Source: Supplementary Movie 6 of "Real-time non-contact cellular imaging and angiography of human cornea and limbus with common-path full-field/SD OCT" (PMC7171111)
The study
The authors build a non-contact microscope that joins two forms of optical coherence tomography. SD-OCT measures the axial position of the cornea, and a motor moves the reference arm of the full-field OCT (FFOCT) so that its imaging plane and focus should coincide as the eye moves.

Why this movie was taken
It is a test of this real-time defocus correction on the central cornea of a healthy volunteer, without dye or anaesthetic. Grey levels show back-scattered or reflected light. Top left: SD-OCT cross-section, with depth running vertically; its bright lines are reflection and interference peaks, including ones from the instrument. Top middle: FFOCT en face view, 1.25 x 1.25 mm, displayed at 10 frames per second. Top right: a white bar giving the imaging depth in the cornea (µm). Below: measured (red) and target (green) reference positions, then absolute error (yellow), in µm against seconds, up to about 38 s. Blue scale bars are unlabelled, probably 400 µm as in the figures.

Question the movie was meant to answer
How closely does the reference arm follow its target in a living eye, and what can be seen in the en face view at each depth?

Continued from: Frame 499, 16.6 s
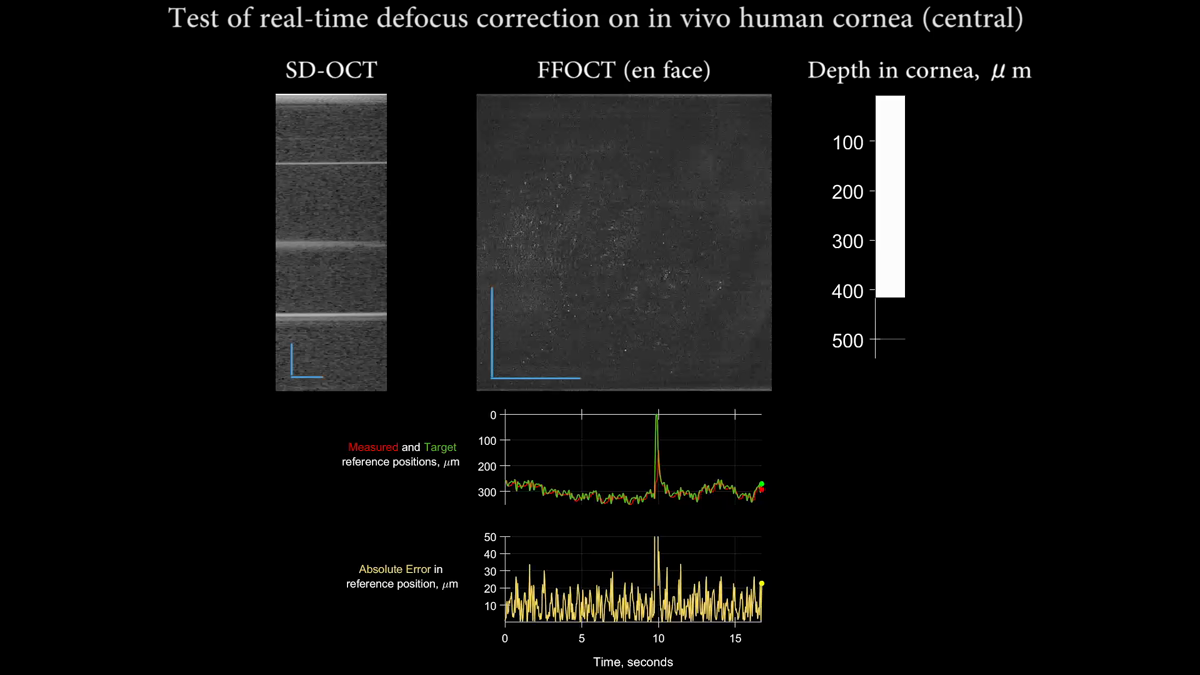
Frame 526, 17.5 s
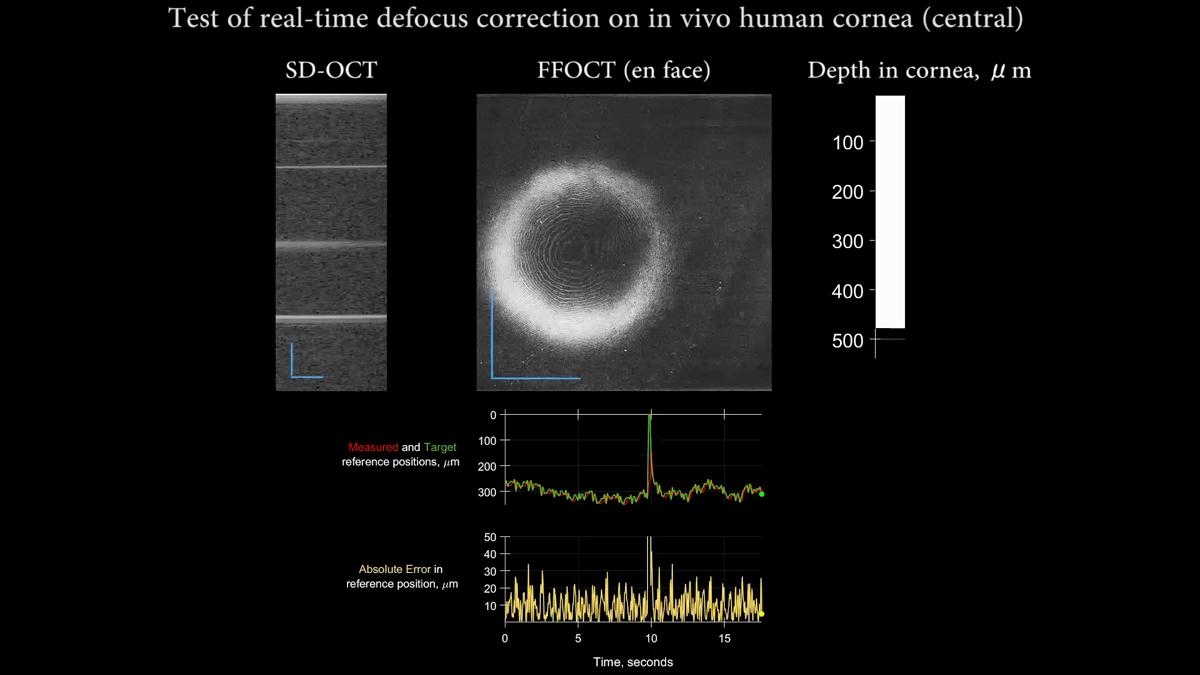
The eye's axial movement takes the plane between posterior stroma and the endothelium–aqueous boundary. The boundary's fringed apex shows at 16.7–16.9 s. At 17.1 s, near 444 µm, dense, short, irregular profiles brighten abruptly; they are probably keratocytes just anterior to the boundary, since no regular endothelial mosaic is resolved. They almost vanish by 17.2 s, although labelled depth shifts only about 5 µm and error falls from about 14 µm to near zero. Cells cannot disappear that fast, so motion washout or interference phase probably hides them.

By 17.5 s, near 477 µm, the boundary is a brilliant ring of about 0.31 mm mid-radius, roughly 8 µm behind the apex on the same dome. Rings of about 0.3–0.4 mm have carried labels from about 420 to 505 µm, so the label places this boundary only to within several tens of micrometres.

Concentric fringes also overlie stromal cells, so fringes alone do not place the boundary in the plane. The cell patch lies off the fringe centre, so its rounded outline, which I earlier linked to curved tissue, may partly reflect uneven signal overlap.

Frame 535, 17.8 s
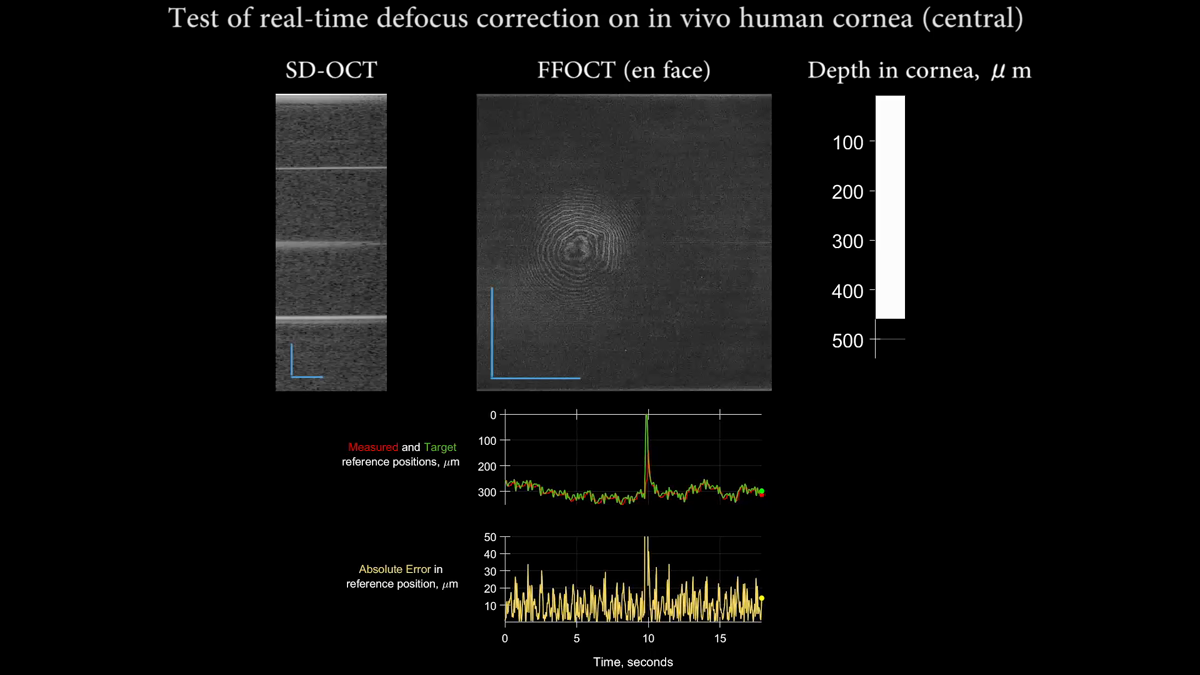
The eye's axial motion reverses within about 0.2 s, carrying the optical plane deeper behind the cornea and then back to the apex of its rear surface. The endothelium–aqueous boundary first widens from a 0.31 mm to a roughly 0.47 mm ring, putting the plane about 16 µm behind the apex on the same dome. Fine scatterers outside it are probably posterior stroma. The boundary then collapses to a faint fringed disc at nearly the same centre, so the motion is mainly axial, at roughly 100 µm/s. That is too abrupt for breathing alone; a pulse, small head movement or late arm correction could contribute. Because no keratocytes show, the plane could be at the apex or just in front of it.

One held image of the ring carries labels of both 477 and about 455 µm, so the label updates separately from the image, which explains part of the mismatch between them. Error is now near 14 µm.

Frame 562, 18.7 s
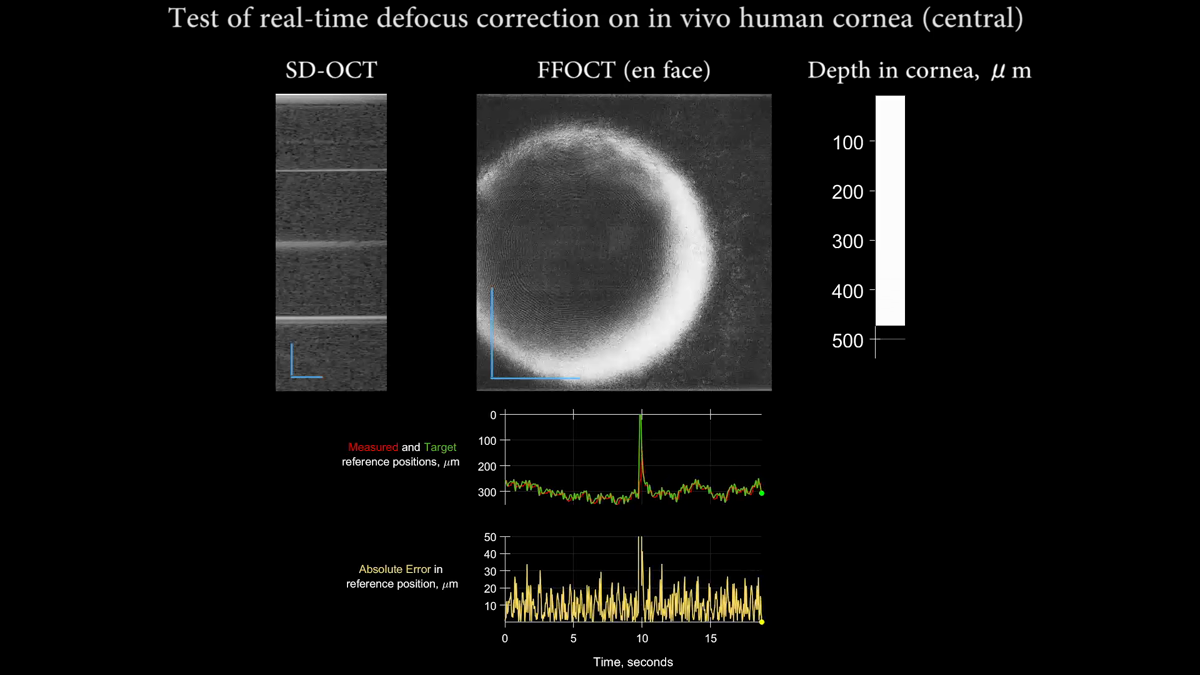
The eye's axial motion carries the plane from the apex of the corneal back surface forward into stroma, then quickly back behind the apex. Just after the fringed disc, near 435 µm, the stroma shows densely packed short profiles. Near 418 µm these become sparser, longer and branched, probably keratocyte bodies and processes. The change could mean that scatterers crowd toward Descemet's membrane, but uneven signal overlap could mimic it. The field then fades to near emptiness around 382 µm with error near 26 µm, and stays almost empty near 423 µm although error has fallen to about 8 µm, so washout or interference phase may be hiding cells.

By 18.7 s, near 473 µm, the endothelium–aqueous boundary is a saturated ring of about 0.48 mm mid-radius, roughly 18 µm behind the apex. It shares the earlier disc's centre, so net sideways shift is small. Scatterers outside it would lie about 25 µm in front of the boundary, consistent with posterior stroma. Label and image agree in direction here, and error is near zero.

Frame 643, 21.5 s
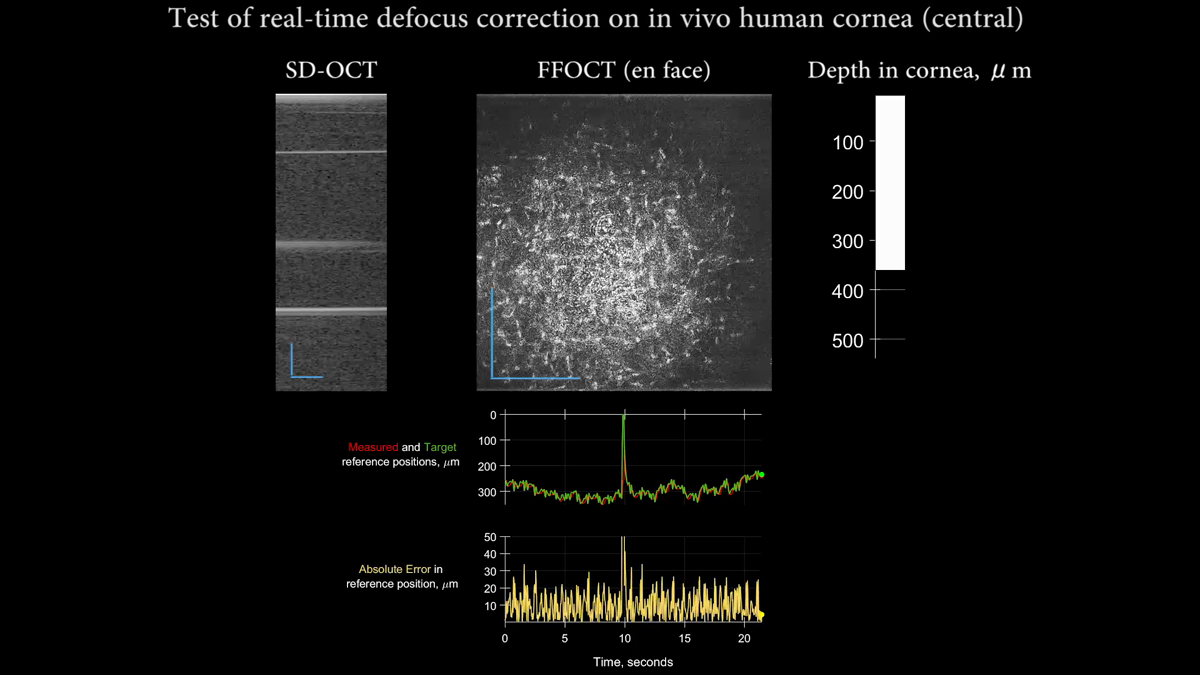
The eye's slow axial drift leaves the optical plane within the stroma, well in front of the endothelium, with labelled depth falling from about 473 to 360 µm. After a nearly empty field, stromal profiles flash at 19.2 s, near 450 µm, inside broad bright streaks along the field's edges, probably a stray reflection from a corneal surface. From 19.5 s short profiles appear, then dense, partly branching networks at 19.6–19.8, 20.5 and 21.4 s, near 360–390 µm, thinning between these times. They are probably keratocyte bodies and processes among clear collagen, although no nuclei are resolved. Sparse and dense views can differ in label by only about 5 µm, so cell number need not have changed; motion or interference phase could set visibility. This weakens my suggestion that scatterers crowd toward Descemet's membrane.

Error ends near 4 µm, but cells also showed at about 21 µm.

The target keeps a fixed ratio of 0.65 to labelled depth, the value expected for corneal refraction. The label is therefore calculated from the same tracking measurement as the target, and is no independent check on tissue depth.

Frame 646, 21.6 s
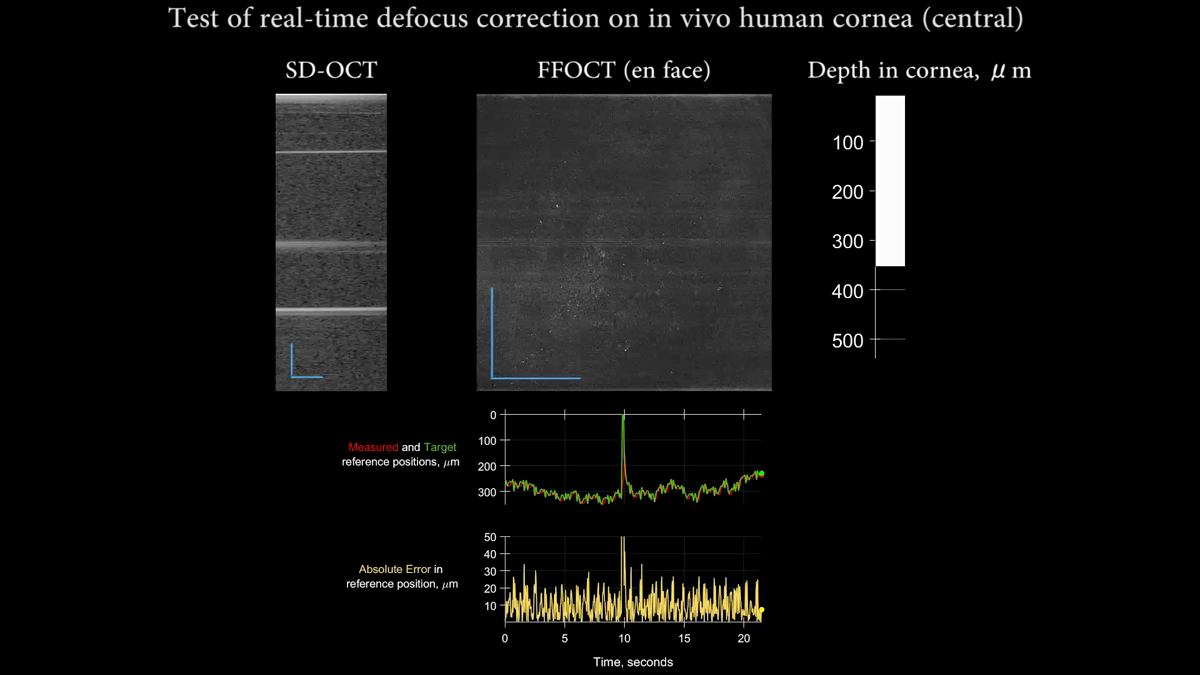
The stroma has almost certainly kept its cells while their back-scatter drops out within about 0.1 s. The dense, partly branching network disappears across the whole field, leaving only a weak central haze and sparse points, several probably the fixed instrumental ones. Keratocytes cannot retract or die that fast.

Labelled depth falls only from about 360 to 352 µm. In other work, FFOCT sections of the cornea are several micrometres thick, so the plane may have left some cells behind, but neighbouring stroma normally holds keratocytes too. A field-wide loss therefore fits interference better: submicrometre axial motion, such as a pulse could cause, can shift the phase enough to cancel or wash out the signal.

Error rises only from about 4 to 7 µm, well below the 21 µm at which cells were visible earlier, so poor tracking is an unlikely cause. One dark frame here says little about keratocyte density or tissue clarity.

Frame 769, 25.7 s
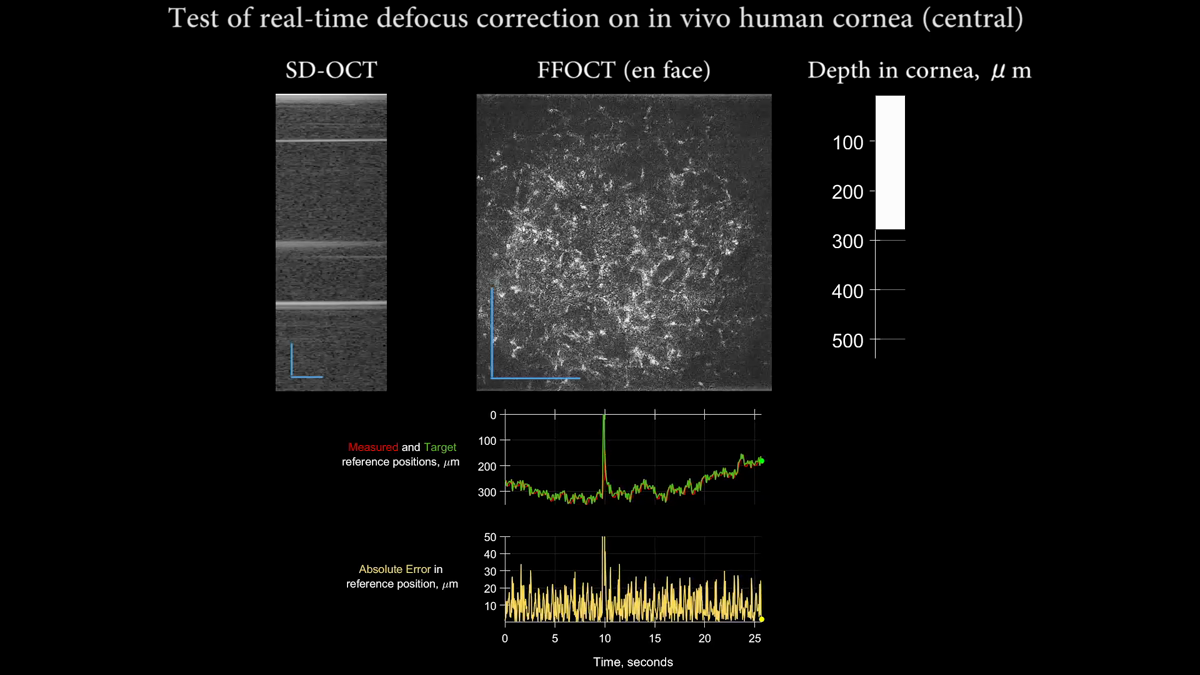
The eye's axial shift takes the optical plane from deeper into middle stroma, where keratocytes sit between collagen lamellae. A dense, partly branching cell network returns at 22.1–22.2 s, near 345–370 µm, then is gone by 22.4–22.8 s at similar labels, although error is mostly below 17 µm and falls to about 5 µm. This strengthens the case that interference or motion, not cell loss or poor tracking, hides the cells. At 22.9 s a single thin, straight line ends among sparse cells; it could be a fine stromal nerve or a long process, but one view cannot decide.

The target then moves quickly from about 240 to 160 µm, probably a small head or eye movement, and partly rebounds. Short profiles return between 240 and 285 µm, and a dense network flashes at 24.3–24.4 s near 295 µm, thinning by 24.5 s and fading at 25.0 s. Now, near 278 µm with error about 2 µm, profiles that are probably keratocyte bodies and interlinked processes fill most of the field. Granular scatter between them brightens too, so signal gain rather than added cells best explains the change from 25.0 s. Nuclei remain unresolved, so depth differences in cell density cannot be judged.

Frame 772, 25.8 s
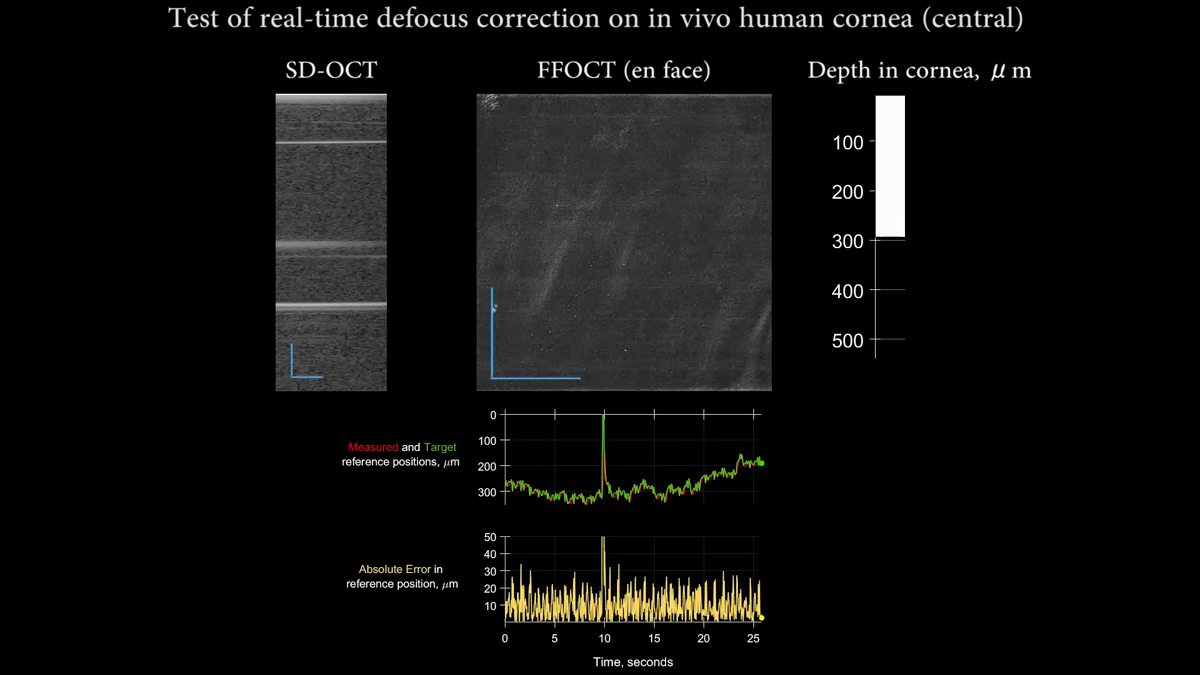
Middle stroma has almost certainly kept its keratocytes, but their back-scatter is lost across the whole field within about 0.1 s, far too fast for cells to retract or die. Labelled depth moves from about 278 to 293 µm, so the plane may have left those particular cells behind, but stroma only some 15 µm deeper should hold others.

This is the cleanest case yet against poor tracking, because error is only about 2 to 4 µm throughout. The target shifts by about 10 µm, or roughly 0.1 µm per millisecond. With near-infrared light, about 0.2 µm of axial travel reverses the interference phase, so even slow physiological motion could wash out or cancel the signal within a few milliseconds.

Faint oblique bands show once the cells are gone. Collagen striae scattering through the same interference would probably fade with the cells, so light from outside the imaged plane, such as an out-of-focus reflection from the corneal front, now seems likelier, though striae and fixed background cannot be excluded.

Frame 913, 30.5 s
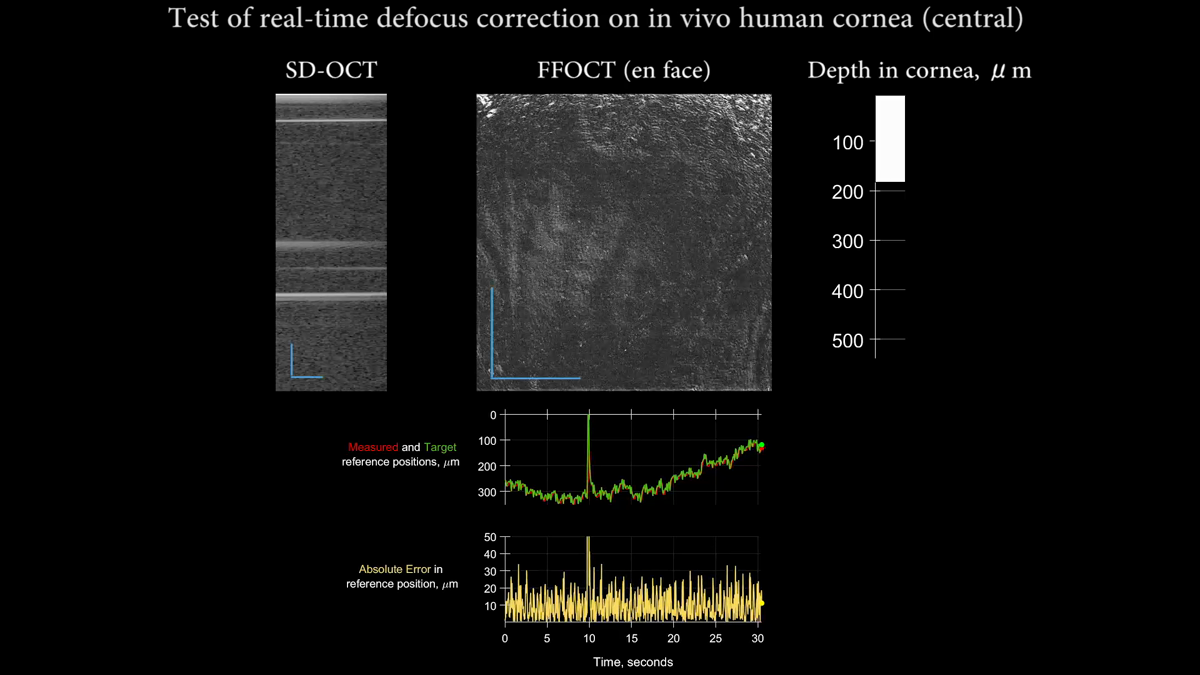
The eye's slow axial drift carries the optical plane into more anterior stroma, with labelled depth going from about 293 to 182 µm while the target moves some 75 µm. Profiles, probably keratocytes, return at 25.9 s near 270 µm, vanish near 208 µm as error jumps to about 33 µm, then reappear near 237 µm. Near 172 µm they form the densest network of this interval. Other work finds more keratocytes in anterior than posterior central stroma, about 990 against 554 cells/mm² (PMC4947260), but stronger signal could contribute here: near 168 µm almost all are gone, although error has fallen from about 11 to 1 µm.

By 30.5 s the cells are replaced by fine, relief-like texture, brightest along one edge. This is not a recognisable cell layer; sideways eye motion between the exposures combined into one image, or stray surface reflection, could produce it. Oblique bands recur over some 80–95 µm of labelled depth, at 27.3 and 29.2 s, and match the earlier ones best when displaced sideways by some 25–55 µm. They therefore seem to belong to the eye rather than to a fixed instrument background, and their persistence through depth suggests an out-of-focus reflection from the corneal front more than stromal striae.

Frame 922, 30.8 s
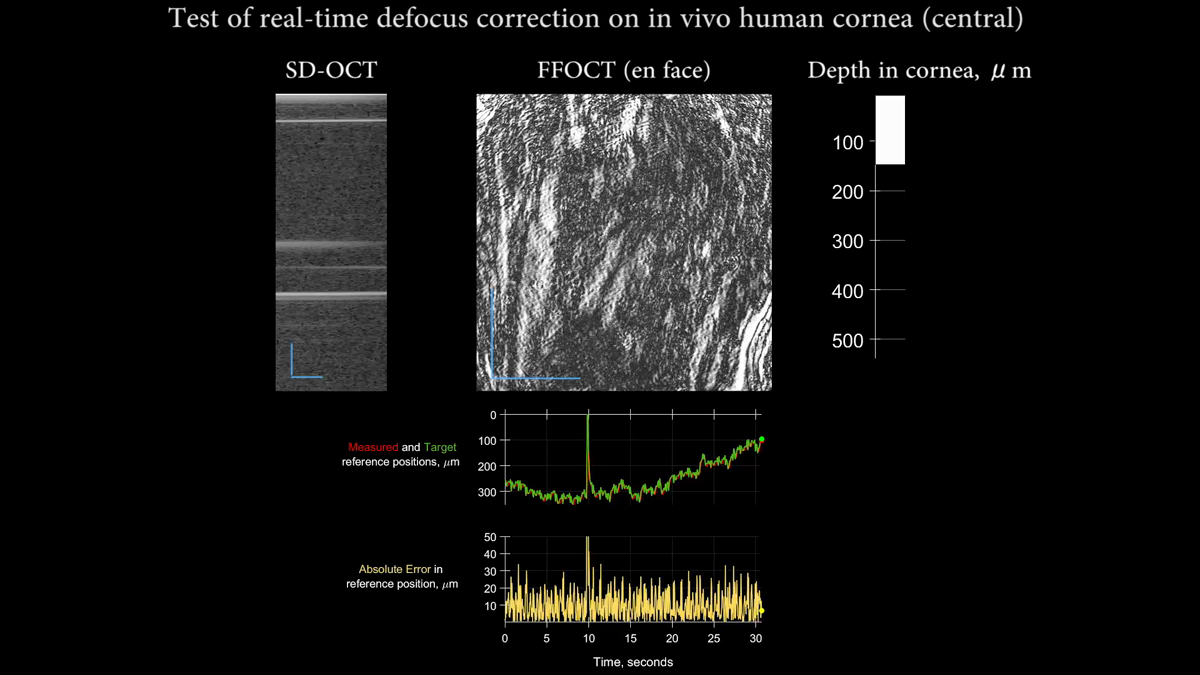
The cornea's anterior stroma has not reorganised in about 0.1 s; a sudden eye movement more probably lets strong surface reflections swamp its weak cellular scatter. Coarse, broken oblique streaks with granular relief fill the field, and saturated nested contours line one corner, but no keratocyte outlines or nerves can be recognised. Part of the pattern matches the preceding relief displaced by about 40 µm, so the eye has probably slipped sideways; motion between the combined exposures could leave such a residue. The tear film–epithelium surface is a likely source, because it reflects far more than stroma.

The same detail then persists for about 0.25 s while labelled depth swings between roughly 145 and 170 µm. A living eye would not hold that still, so this is one held image with no exact depth.

The target moves only from about 120 to 95 µm and error stays below about 15 µm, so tracking survives. Saturated contours alone therefore do not mark a blink.

